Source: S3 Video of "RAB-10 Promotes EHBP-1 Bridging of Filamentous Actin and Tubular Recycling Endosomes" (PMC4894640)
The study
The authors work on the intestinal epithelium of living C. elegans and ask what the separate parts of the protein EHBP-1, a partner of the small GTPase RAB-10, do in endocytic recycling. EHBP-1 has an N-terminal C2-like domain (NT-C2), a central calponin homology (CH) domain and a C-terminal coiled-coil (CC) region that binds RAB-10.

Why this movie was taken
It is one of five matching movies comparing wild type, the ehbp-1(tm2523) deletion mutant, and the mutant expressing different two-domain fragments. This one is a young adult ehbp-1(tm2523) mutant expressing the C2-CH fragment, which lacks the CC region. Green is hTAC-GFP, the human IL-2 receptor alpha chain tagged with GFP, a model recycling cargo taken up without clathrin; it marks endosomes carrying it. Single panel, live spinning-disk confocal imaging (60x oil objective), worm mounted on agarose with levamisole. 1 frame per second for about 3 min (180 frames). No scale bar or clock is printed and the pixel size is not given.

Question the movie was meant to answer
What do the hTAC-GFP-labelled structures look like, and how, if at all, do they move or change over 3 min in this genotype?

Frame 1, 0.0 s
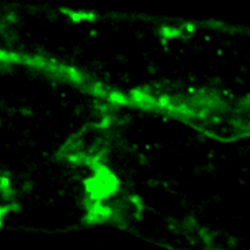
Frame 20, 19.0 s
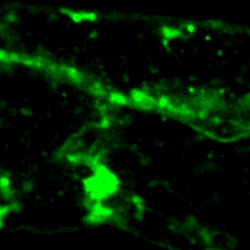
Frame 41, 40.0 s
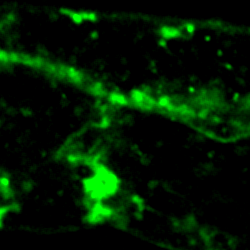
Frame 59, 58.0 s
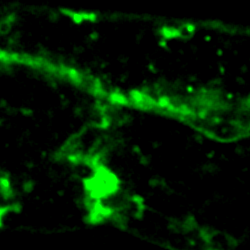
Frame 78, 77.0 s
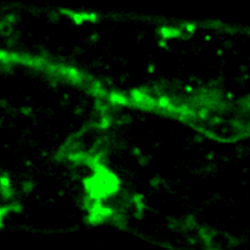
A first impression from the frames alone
A nearly continuous tubule becomes a bent chain of beads without dispersing. Seen: the body is a nearly continuous curved rod through the first minute. It looks beaded by about 95-134 s, changes angle with a short crossing spur at 143-150 s, and is a set of separate-looking beads by 173-179 s. The beads do not drift apart. Inference: the membrane may be pearling, with necks that thin but are not cut, as expected if tubulation or constriction proceeds while scission or track-based removal is delayed. Separate vesicles on one tether, or a tilting tubule, would look alike.

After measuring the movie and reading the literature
A three-lobed endosome bends and its lobes separate
In one animal, a single membrane compartment that already had three lobes bent sharply about two and a half minutes in, and one of its two visible links then faded while the lobes stayed side by side.

This rests on one object in one animal, from a single focal plane. The tests that would tell a cut link from a thin or tilted one (a z-stack, or bleaching one lobe) cannot be run here, so the mechanism is untested.

What is seen: a small hTAC-GFP endosome beside the bright mass, already three-lobed in the first frames. For most of the movie the links between lobes stay bright, and the upper one is brighter relative to its neighbours in the second minute (0.86) than in the first (0.77), the reverse of steady beading.

Then the chain bends. The angle at the middle lobe goes from 138 degrees at frame 141 to 110 at frame 150, both gaps widen to about 10 px and both links dim. The upper link recovers in part, then falls from 0.58 to 0.30 over frames 165-173. The lower link holds near 0.5, and the lobes stay within about 12 px.

Some of this is optics: close blobs merge and parted blobs separate. But both links are brighter than unlinked lobes would give until about frame 165; at the end the upper link is only slightly above that level (0.30 seen, 0.23-0.24 predicted), so a dim link may remain, while the lower is clearly above it (0.49 against 0.30-0.32). Tilt remains possible, since the top lobe loses about 40% of its light over the movie; but most of that loss comes before the bend, and total light is nearly kept across it. A pull by the attached thread is not favoured: the middle lobe moves mostly across the thread.

Pearling with delayed scission is not supported. The lobes precede the change, the change is abrupt and partly reversible, and staying joined is not special to this genotype: one measured wild-type pair deepens from 0.72 to 0.58 and stays together, and a CH-CC pair is unchanged. An automatic survey found falling necks in 2 of 8 tracked pairs here and 4 of 9 in wild type, but it missed this object and some tracks hopped, so no genotype comparison is made.

The paper counts tubule movements (about 18 wild type, 1 mutant, 7 C2-CH), and this object probably falls in that class (inference). The nearest paper opened describes budding, suspension and fission of the same cargo's tubules, through EHBP-1, SID-3 and dynamin. What is left is one more example of tubule remodelling.

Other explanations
1. Tilt or rotation of an unchanged lobed endosome in one focal plane, about 0.2. For: the top lobe loses about 40% of its signal and total falls about 20% over the movie; no z-stack. Against: most of that loss precedes the bend, and signal is nearly kept across it; the lower link persists. 
2. Scission of the upper link without dispersal, about 0.1 as the main account (compatible with the best one). For: neck falls to 0.30 over frames 165-173 and stays. Against: still slightly above the no-link prediction (0.23-0.24); lobes only about 11 px apart; a thin tubule would look the same. 
3. Pearling with scission delayed by the missing CC region (first reader), about 0.05. For: both links are real signal beyond blur, and the lower one persists. Against: lobes at frame 1, upper neck shallower mid-movie, change abrupt and partly reversible; wild type also keeps a joined pair with a deepening neck (1 measured). 
4. Separate vesicles clustered or on a shared track, about 0.05. For: no continuity test. Against: signal between them exceeds blur, and they move as a linked chain. 
5. Drift, bleaching, saturation or repeated frames: not supported; local defocus falls under rival 1.

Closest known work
Nearest paper opened: PMC7239482 (passages). Same tissue and hTAC-GFP cargo; EHBP-1 recruits SID-3, acting with NCK-1 and dynamin DYN-1 in tubule fission. Tubules pass through budding, suspension, fission and fusion of the carrier; about 70.9% fission per budding in wild type, about 26.08% without SID-3, with prolonged suspension and retraction. Same: tissue, cargo, EHBP-1 link, waiting before fission. Differs: sid-3 loss rather than C2-CH, dynamin co-imaged, no lobed chain or neck profile in the passages read. Left as new: only one described example of a lobed endosome bending and losing one visible link in C2-CH; no new mechanism. 
PMC4894640 (source, opened): movement counts. 
Abstracts only, from searches: PMC4214196 (GRAF1/MICAL-L1/EHD1 tubule vesiculation), PMC6281616 (ATP-bound EHD1 bulges model tubes), PMC3091875 (tubule fission blocked by dynasore). Search results showed no description of this chain in this genotype.

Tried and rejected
First neck-profile script used a crop shifted off the object; only its drift numbers are used. Peak tracking of the object failed before frame 61 (NaN and about 16 px values), so early values come from the three-Gaussian fit. The automatic five-movie survey did not retain the known object and some tracks hopped, so it is not used as evidence of absence or of a genotype difference. Pull by the thread was considered and is not favoured. My first-draft statement that the upper neck fully matches the no-link level is weakened to 'near it'.

